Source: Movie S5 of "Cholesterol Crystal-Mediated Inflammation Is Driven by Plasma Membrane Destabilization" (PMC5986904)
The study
The authors ask how small cholesterol crystals act on mouse macrophages, comparing them with other particles. One approach presses a single particle, glued to an atomic force microscope (AFM) cantilever, onto a cell or a cell-free vesicle.

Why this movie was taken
It is one of a set with different tips (cholesterol crystal, empty tip, latex bead, silica); here the tip carries a silica crystal. The targets are giant plasma-membrane vesicles (GPMV) made with PFA from bone-marrow-derived macrophages of GFP-transgenic mice, biotinylated and anchored to streptavidin-coated glass. They contain GFP, so brightness reports GFP in the vesicle. The tip is held on a vesicle at constant height. Single grey-scale panel; the first frame has a bright grey background, the last a dark one. No label marks the touched vesicle or the crystal. The printed clock runs from 0 to 1 h 58 min over 60 frames, about 2 min apart if even (the text gives 20 or 30 s intervals). Scale bar 10 µm.

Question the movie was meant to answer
What happens to the GFP signal of a vesicle during prolonged contact with a silica crystal?

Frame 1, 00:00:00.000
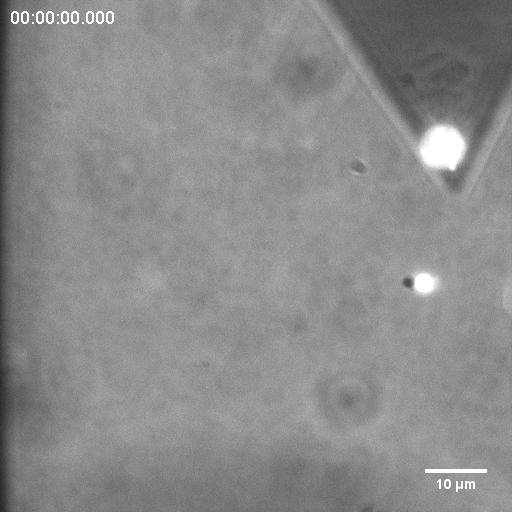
The system is a stripped-down macrophage surface: giant vesicles of plasma membrane, shed from PFA-treated cells, enclosing cytosol with soluble GFP. They keep much of the native lipid and protein mix, but should lack an organised actin cortex, a nucleus and active metabolism, so they cannot engulf a particle or mount a cell's energy-dependent membrane repair. GFP, a protein of about 27 kDa, cannot cross an intact bilayer, so its retention reports a membrane without large, lasting holes. The experiment asks whether silica contact alone can breach that barrier. In other work, silica surfaces bind phospholipid headgroups and can lyse red cells and damage phagolysosomes (PMC4318150), so leakage is plausible here, but so is no effect.

At the start, the vesicle beneath the cantilever, close behind its apex and probably the target, is about 7 µm across, roughly round and full of GFP, so its membrane is evidently sealed. A small bright bump on its edge may be an attached vesicle or a bleb. A second, smaller GFP-filled vesicle, which looks about 4 µm wide but is probably enlarged by glare, lies clear of the cantilever and can serve as an untouched control for bleaching and spontaneous leakage. The crystal and its contact point cannot be made out, and both vesicles look saturated, so a modest early GFP loss could go unseen.

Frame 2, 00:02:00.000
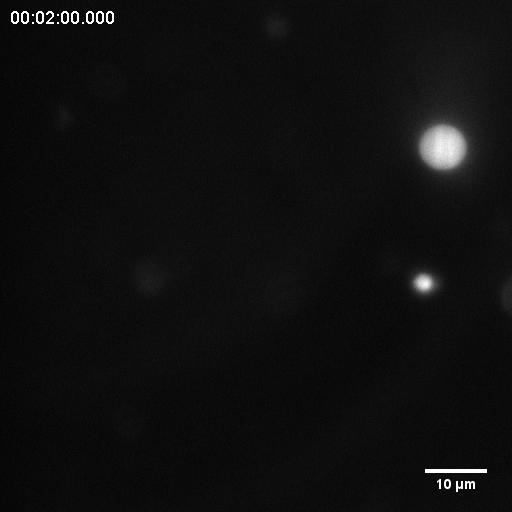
The target vesicle still holds its GFP two minutes in, so its membrane shows no sign of a large, lasting breach. With transmitted light apparently now off, the dark background and dimmer vesicles don't indicate GFP loss. GFP fills a smooth disc about 7 µm across, with no collapse or local gap, and the smaller vesicle, now seen without glare to be under 3 µm wide, also remains filled.

GFP diffuses fast: by a rough estimate, a stable pore 100 nm in radius would largely empty a vesicle this size within tens of seconds. If silica is already pressing on it, any hole must be much smaller, transient or absent; the frame does not show the crystal or when contact began. The faint surrounding haze is roughly twice as strong toward the cantilever's body as on the opposite side, so it is probably the vesicle's own light, out of focus or reflected by the cantilever, not escaped GFP, which would disperse quickly.

The bump on the edge has no counterpart here, so I would no longer favour a GFP-filled bleb; it was more likely a transmitted-light feature. This unsaturated frame is the better baseline for leakage.

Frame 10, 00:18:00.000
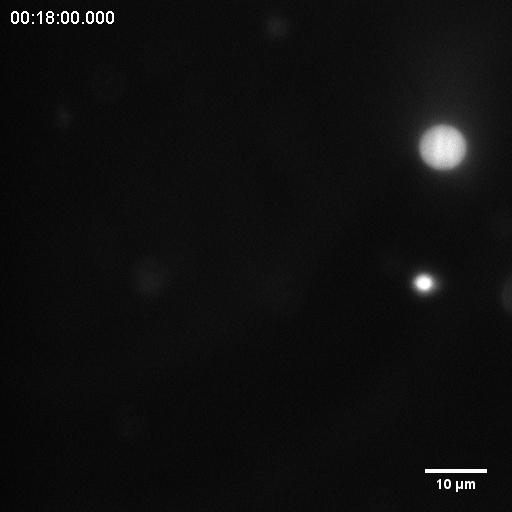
The target vesicle keeps its GFP through 18 minutes, so its membrane remains a working barrier to protein. It stays evenly filled, round and about 7 µm across, with no progressive dimming, deflation or displacement. Bleaching is evidently slight at this sampling, which would make a later loss easier to attribute to leakage.

The longer wait tightens the limit on damage: by a rough estimate, even one permanently open pore about 10 nm in radius would drain most of the free GFP within minutes. Any silica-induced defects are therefore probably too small for GFP, or reseal quickly by passive lipid flow. Contact still can't be verified here, and PFA could have crosslinked some GFP in place, which would mask a leak.

The smaller vesicle brightens and dims without a trend, probably from slight focus changes or motion, so it is a noisier control than I first suggested.

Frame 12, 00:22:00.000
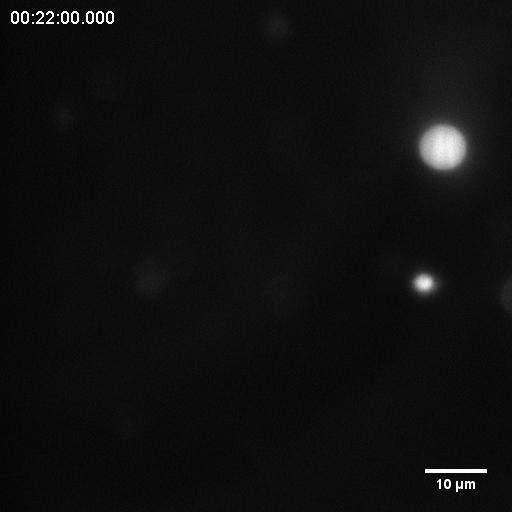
The target vesicle still retains its GFP at 22 minutes, with no measurable change in brightness, outline or position, so its membrane remains closed to protein. Four more minutes without a decline argue against a slow, steady leak as well as a sudden rupture, although a loss of a few percent could go unnoticed.

The smaller, untouched vesicle loses some of its peak brightness over the interval while staying in place and about the same size. Since the target holds steady under the same illumination, bleaching or a weaker lamp is an unlikely cause. The dip is within this vesicle's earlier ups and downs, so it probably shifted slightly in focus, perhaps by rocking on its biotin-streptavidin tethers; a small spontaneous leak would have to continue downward to be convincing. Nothing here can be attributed to silica.

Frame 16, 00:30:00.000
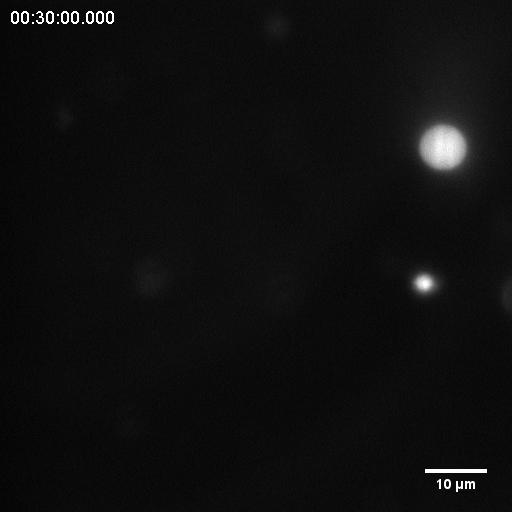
The target vesicle shows no detectable change from 22 to 30 minutes: it stays round, evenly filled with GFP and the same size, so its membrane still holds protein in. The continued wait matters mainly for small defects. By a rough estimate, a single pore about 5 nm in radius, only about twice the size of GFP, could take an hour or more to drain this volume, so a leak that slow isn't yet excluded. Holes passing only ions would be invisible to this reporter. The unchanged size doesn't settle that either, because an already taut sphere can swell very little before it bursts.

The smaller, untouched vesicle does not continue its earlier dimming; its centre is as bright as before or slightly brighter. That weakens the idea of a spontaneous leak and favours slight focus changes. So far, there is no sign that silica has breached the target's membrane, assuming the crystal is in contact with it.

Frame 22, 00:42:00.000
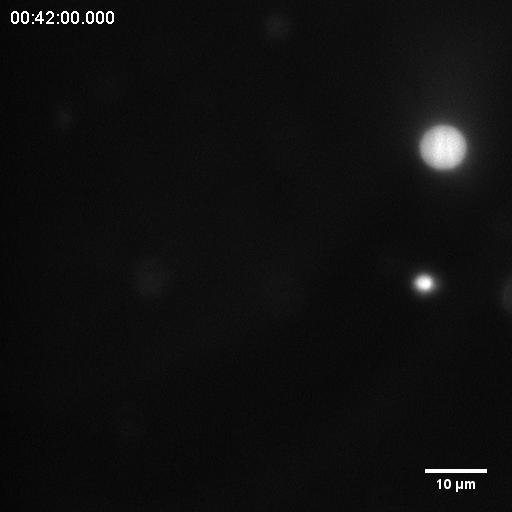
The target vesicle still holds its GFP at 42 minutes, with the same round outline, size and even filling, so its membrane remains closed to protein. Its slight brightness differences come and go without a decline.

The longer record now also argues against a small but lasting pore. By the earlier rough estimate, a hole about 5 nm in radius, open since the 2-minute baseline, should have let out around a third of the free GFP by now. That loss should be visible, so my 30-minute note was probably too cautious about pores of this size. Still possible are tighter or briefly open defects, a pore that opened only recently, and GFP fixed in place by PFA.

The smaller, untouched vesicle dims somewhat midway, then recovers fully. Leaked GFP would not return, so this supports focus shifts or slight rocking over leakage. If silica is in contact, it has produced no detectable breach so far.

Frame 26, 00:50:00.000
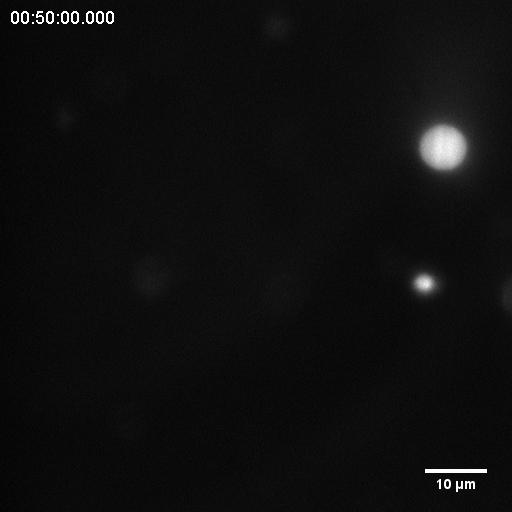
The target vesicle goes on holding its GFP to 50 minutes, round and unchanged in size, so its membrane shows no new permeability to protein. Both it and the untouched vesicle look slightly dimmer at the end, the smaller one more clearly at its centre. A dip shared with the untouched vesicle points to focus or illumination rather than damage by silica, and a single low reading is within the earlier flicker.

The steady retention says something about the preparation too. In other work, many chemically induced GPMVs were found to be permeable to hydrophilic molecules as large as small proteins. Either this target is one of the tight ones, or PFA has fixed part of its GFP in place. The much fainter round bodies elsewhere could be vesicles that lost GFP earlier, but they could equally be poorly loaded or out of focus; they do not change visibly here.

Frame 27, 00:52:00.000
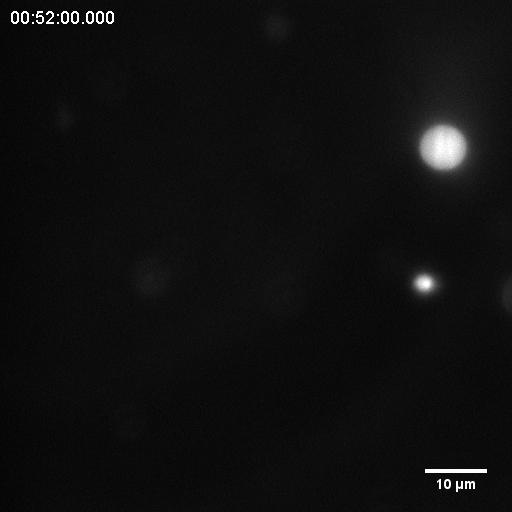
The target vesicle still holds its GFP at 52 minutes, and its membrane remains closed to protein. It has the same round outline and size, and its GFP signal is slightly brighter than two minutes ago. The untouched vesicle brightens with it, again more clearly at its centre.

This recovery settles the shared dip at 50 minutes: GFP that had leaked into the surrounding medium would be diluted and could not refill either vesicle, so neither lost a detectable amount then. Because both rose together, the cause was probably common to the field, such as a small change in lamp output or focus; the smaller vesicle's larger swing fits focus better, since a small sphere's peak brightness is more sensitive to it. Silica, if in contact, still shows no effect on protein retention, though defects too small or too brief for GFP remain untested.

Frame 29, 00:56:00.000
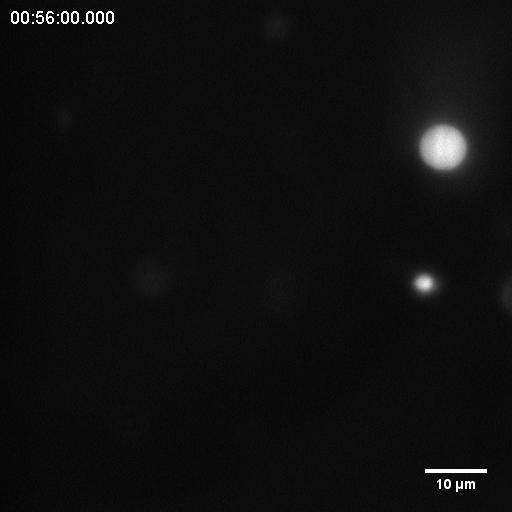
The target vesicle still retains its GFP at 56 minutes, so its membrane shows no new permeability to protein. It looks slightly dimmer than at 52 minutes, but so does the untouched vesicle, again most clearly at its centre, and both changes are within the flicker already seen. A leak caused by silica should dim the target relative to its neighbour, and that does not happen here. A small change in focus or lamp output is the likelier cause, though slight bleaching of both vesicles is also possible.

The target also keeps its round outline, its size and its place on the glass, so nothing suggests that the membrane is tearing, collapsing or coming off its tethers. A dent at the top, where the tip would press, could easily be missed in this view, so the unchanged outline neither confirms nor rules out contact with the crystal.

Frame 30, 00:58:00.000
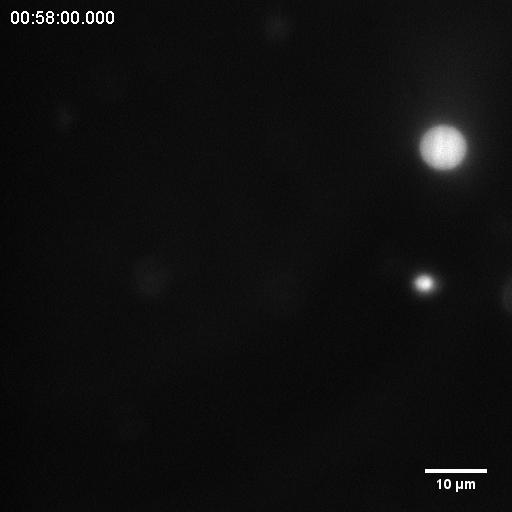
The target vesicle still holds its GFP at 58 minutes, about halfway through the recording, so its membrane remains closed to protein. It keeps the same round outline, size, place and even filling, with no brightness change beyond the usual flicker. The untouched vesicle is slightly brighter at its centre again, which weakens the slight bleaching I allowed for at 56 minutes, since bleached GFP would not recover like this; a small focus change fits better.

If the crystal is in contact, the lack of leakage would be physically reasonable. Silica can touch only a small patch of this vesicle, and lipids can flow sideways to relax local strain, so adhesion there may not raise the tension enough to open a lasting pore. In other work, silica's membrane damage also depends on its surface silanols and is reduced by adsorbed protein, but the crystal's surface state is unknown here.

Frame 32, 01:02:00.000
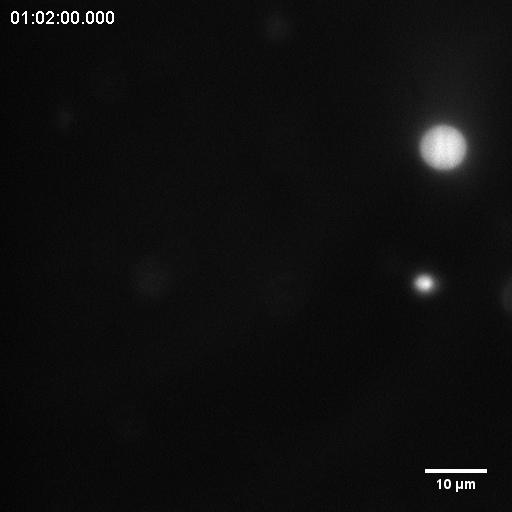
The target vesicle still holds its GFP just past one hour, so its membrane remains closed to protein. It keeps the same round outline, size and place. Its signal rises slightly at 1 h and falls back by 1 h 02 min; the untouched vesicle dims a little over the same last step, so this is the shared flicker seen before, not a leak.

The extra time mainly tightens the limit on a small, lasting defect: by the earlier rough estimate, a pore 5 nm in radius open since the 2-minute baseline would by now have released nearly half of the free GFP, and no such loss is visible. The caveat is GFP mobility. PFA-crosslinked GFP could fill the vesicle just as evenly as free GFP, and only a test such as photobleaching part of the vesicle and watching for recovery would tell them apart. If the silica is in contact, it has so far caused no detectable protein leak.

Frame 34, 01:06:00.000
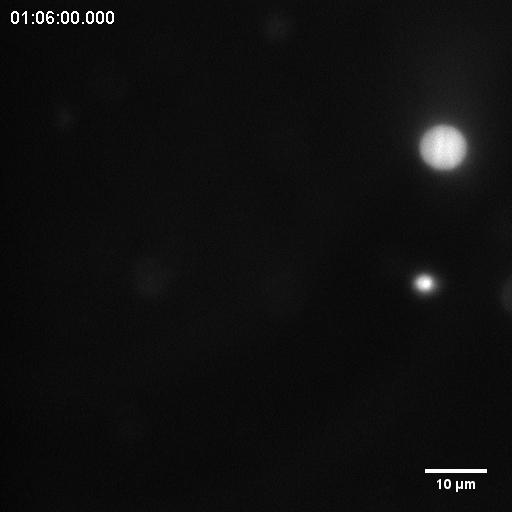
The target vesicle still holds its GFP at 1 h 06 min, with the same round outline, size and place, so its membrane remains closed to protein. The untouched vesicle dims at its centre at 1 h 04 min and is bright again two minutes later, while the target shows no matching dip. Lost GFP would not return, and a weaker lamp should have dimmed both, so a small focus change or slight rocking of the smaller vesicle fits best. This flicker is therefore not always shared, as some earlier notes suggested.

The tip is held at constant height, so if it is touching, the push on the vesicle should stay steady or relax rather than build up, barring drift. A membrane that survived the first push would then probably fail only through slower changes, such as silica gradually binding lipids or spreading its adhesion. No such delayed failure is detectable in GFP retention so far.

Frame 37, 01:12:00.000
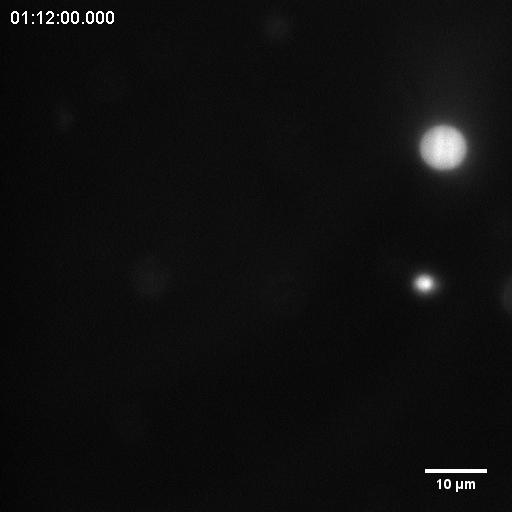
The target vesicle still holds its GFP at 1 h 12 min, with the same round outline, size and place, so its membrane remains closed to protein. Both vesicles look at most slightly dimmer at the end, which is within the usual flicker and is not evidence of a leak.

The steady signal also limits brief openings, which I may have treated too generously as untested. Escaped GFP would not return, so the vesicle in effect adds up every loss. By a rough estimate, pores about 10 nm in radius that were open for only a few minutes in total would have caused a visible drop by now, if most of the GFP is free. In a fluid bilayer, line tension at a pore's edge tends to close it without any energy supply, so rare, short-lived defects under the silica could still escape notice.

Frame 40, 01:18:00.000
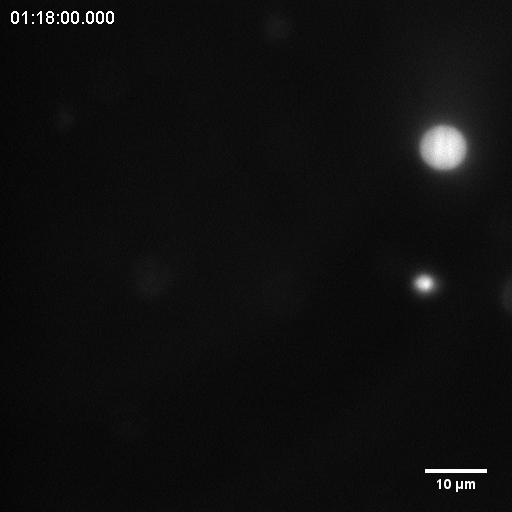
The target vesicle still holds its GFP at 1 h 18 min, with the same round outline, size and place, so its membrane remains closed to protein. It looks no dimmer than at 1 h 12 min, so the possible slight dimming noted then was not the start of a leak. The untouched vesicle fades at its centre at 1 h 14 to 1 h 16 min and then largely recovers, without a matching dip in the target, which again fits a small focus change or rocking.

The faint glow beside the target still reaches farther toward the cantilever's body than away from it, and it is as strong as at 2 minutes. Escaped GFP would disperse and would cost the vesicle brightness, so this is more likely the vesicle's own light scattered or reflected by the cantilever. Its constancy suggests that the tip assembly has stayed overhead, but would not show that silica is touching the membrane. If it is, lipids and proteins at the contact have evidently accommodated it without a lasting opening large enough for GFP.

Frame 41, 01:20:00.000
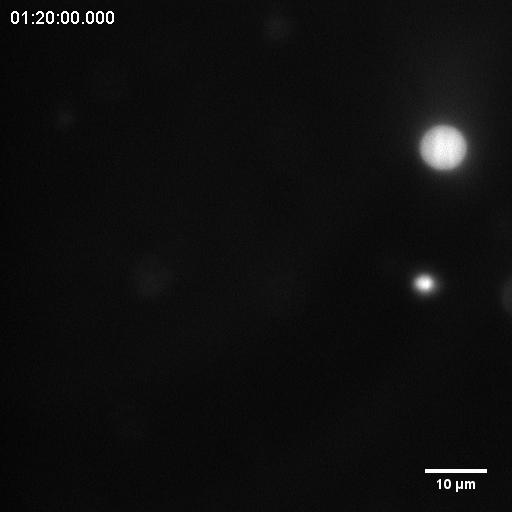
The target vesicle still holds its GFP at 1 h 20 min, with the same round outline, size, place and even filling, so its membrane remains closed to protein. The untouched vesicle is slightly brighter at its centre, continuing its recovery from the earlier fade, which again fits focus or rocking rather than any change in its GFP content.

Continued retention here would not make silica harmless to macrophages. In other work, silica damages them largely after uptake, when phagolysosomes tightly enclose the particles in an acidic, enzyme-rich space. This vesicle cannot engulf the crystal, so the assay tests only direct contact between silica and the outer face of the plasma membrane, over what is probably a small patch. If the crystal is touching, that contact has so far not been enough to cause a detectable protein leak.

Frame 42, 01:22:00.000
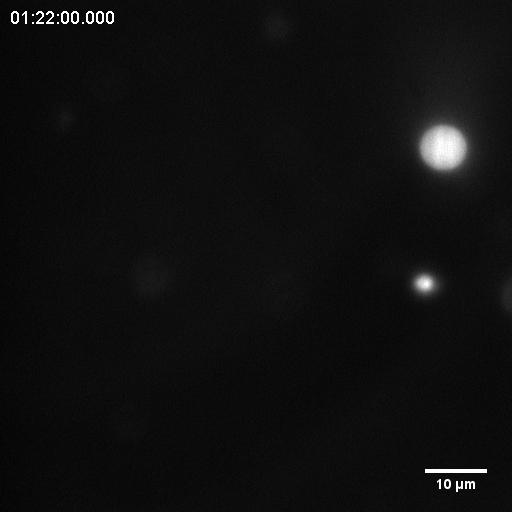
The target vesicle still holds its GFP at 1 h 22 min, with the same round outline, size and place, so its membrane remains closed to protein. Its signal is, if anything, slightly brighter than two minutes ago, while the untouched vesicle is slightly dimmer at its centre. Both differences are within the usual flicker, and their opposite directions don't suit a lamp change. They are also the reverse of what silica damage should do, which is dim the target relative to its neighbour.

By the earlier rough estimate, a single 5 nm pore open since the 2-minute baseline would now have released over half of the free GFP, so a lasting defect of that size looks increasingly unlikely, unless PFA has fixed much of the GFP in place. Whether silica is actually touching the membrane still can't be seen.

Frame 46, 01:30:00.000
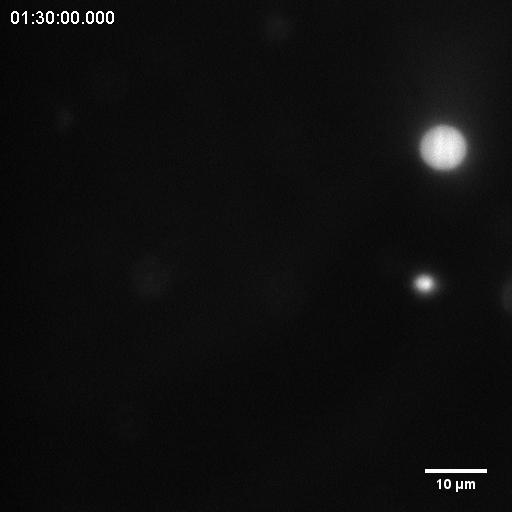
The target vesicle still holds its GFP at 1 h 30 min, with the same round outline, size and place, so its membrane remains closed to protein. It ends slightly dimmer than at 1 h 22 min, but the untouched vesicle is also a little dimmer at its centre. The difference is within the usual flicker, so focus, lamp output or slight bleaching explains it at least as well as a leak, and silica need not be involved.

The long stability fits how silica would be expected to act on a membrane. It probably binds lipid headgroups and proteins at the surface rather than inserting into the bilayer's oily core, and because lipids diffuse within seconds to minutes, local strain should have relaxed long ago. If the crystal is touching, the contact has probably settled into a stable adhesion, although slow changes in membrane proteins or an intermittent contact can't be ruled out.

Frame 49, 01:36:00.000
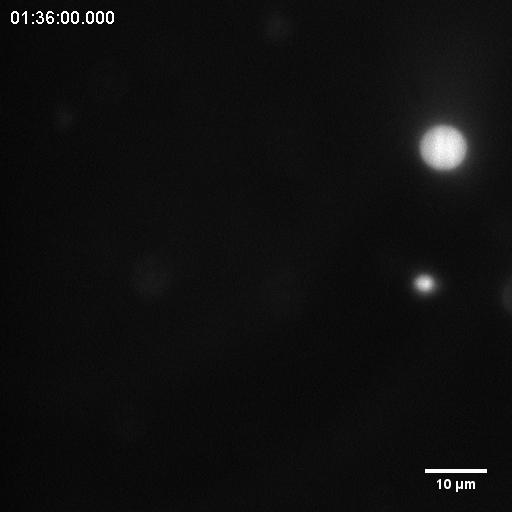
The target vesicle still holds its GFP at 1 h 36 min, with the same round outline, size and place, so its membrane remains closed to protein. It is as bright as at 1 h 30 min or slightly brighter, so the slight dimming noted then was neither a leak nor bleaching, neither of which would reverse like this.

The untouched vesicle brightens a little at 1 h 32 min and then dims at its centre. Its flicker now sits on a lower level, about a tenth below its first 20 minutes, with no matching fall in the target. Slow focus drift is the likelier cause, since a fainter vesicle elsewhere has also blurred and spread, but a slow leak or slight bleaching can't be excluded. It remains a sensitive control for lasting holes: with about a fifteenth of the target's volume or less, it would lose free GFP at least about fifteen times faster through the same pore. Its continued filling suggests that this membrane preparation does not readily form lasting protein-sized pores by itself, unless PFA has fixed the GFP. Silica, if in contact, has not visibly changed that in the target.

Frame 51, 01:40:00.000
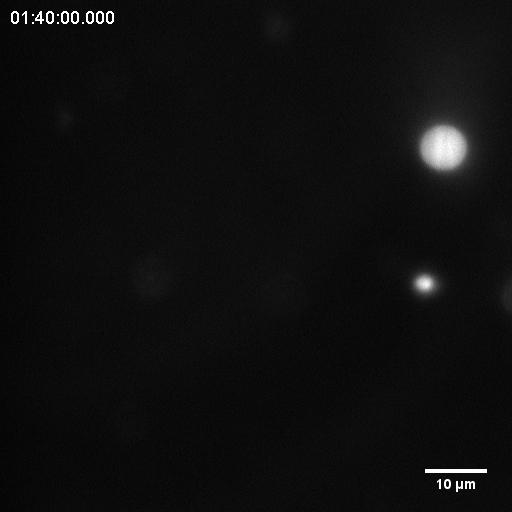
The target vesicle still holds its GFP at 1 h 40 min, with the same round outline, size and place, so its membrane remains closed to protein. Any difference in its brightness since 1 h 36 min is within the usual flicker. The untouched vesicle becomes brighter at its centre, reversing its last dimming, which again fits focus or slight rocking rather than a change in GFP content.

The steady signal also says a little about the vesicle's interior. Common GFP variants dim as pH falls toward 6, so a strong acidification inside is unlikely. That doesn't show the membrane is tight to protons, because if the medium is near neutral, as is probable, protons and other small ions could exchange through silica-induced defects without changing GFP brightness. The result therefore still concerns protein-sized openings only, and contact with the crystal remains unseen.

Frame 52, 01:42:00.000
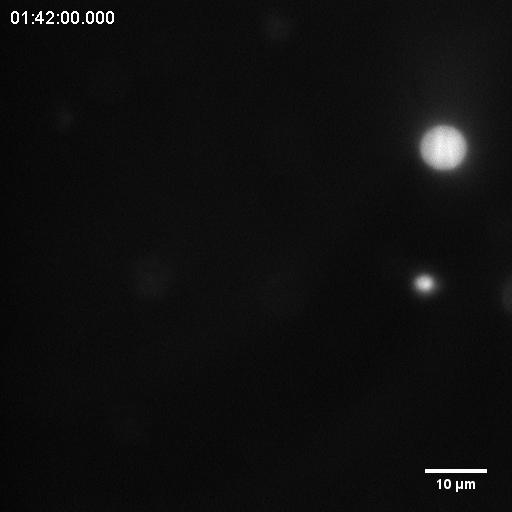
The target vesicle still holds its GFP at 1 h 42 min, with the same round outline, size and place, so its membrane remains closed to protein. It looks at most slightly dimmer than two minutes ago, while the untouched vesicle dims more clearly at its centre, giving back the brightening seen at 1 h 40 min. Silica damage should dim the target more than its neighbour, so a small change in focus or lamp output is the likelier cause.

The missing repair machinery makes the steady signal easier to interpret. In living cells, calcium entering through a wound triggers lysosome fusion and ESCRT-driven shedding of damaged membrane, which can hide an injury. This vesicle should have neither working in an organised way, so its retention of GFP probably reflects few or no protein-sized openings, or passive resealing, rather than active repair. That still assumes that the crystal is touching it and that most of the GFP is free.

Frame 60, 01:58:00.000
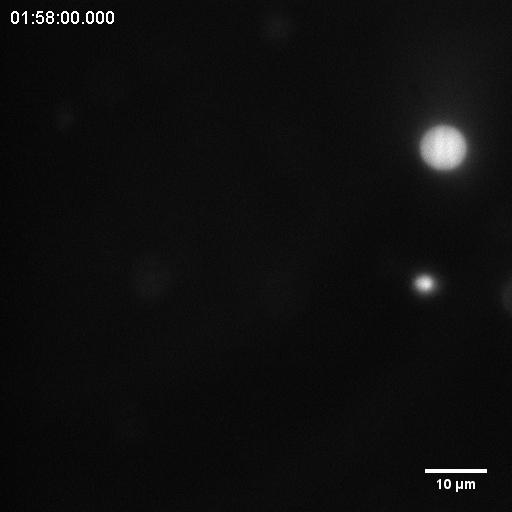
The target vesicle still holds its GFP at 1 h 58 min, the end of the recording, with the same round outline, size and place, so its membrane has remained closed to protein throughout. It ends at most slightly dimmer than at 1 h 42 min, within its usual flicker. The untouched vesicle brightens at its centre around 1 h 50 min and then fades back, probably from focus or rocking, and ends roughly 15% below its early level. That slow fall may be focus drift, slight bleaching or a slow spontaneous leak; the target does not share it, so silica is not implicated.

By the earlier rough estimate, one 5 nm pore open since the 2-minute baseline would have released about two-thirds of the free GFP, so no lasting hole of that size formed early on, unless PFA fixed much of the protein. Ion-sized, rare or very late defects remain possible.

The movie's answer is that prolonged silica contact, taken from the protocol rather than seen, caused no detectable GFP loss in this one vesicle. In the companion cholesterol-crystal movie, a vesicle loses at least 70% of its signal between frames 30 s apart, so most of its GFP was free to leave. If this preparation is comparable, fixed GFP is a weaker worry, and pressure from a hard particle alone is an unlikely explanation for the cholesterol result, although force and contact area would also have to match.

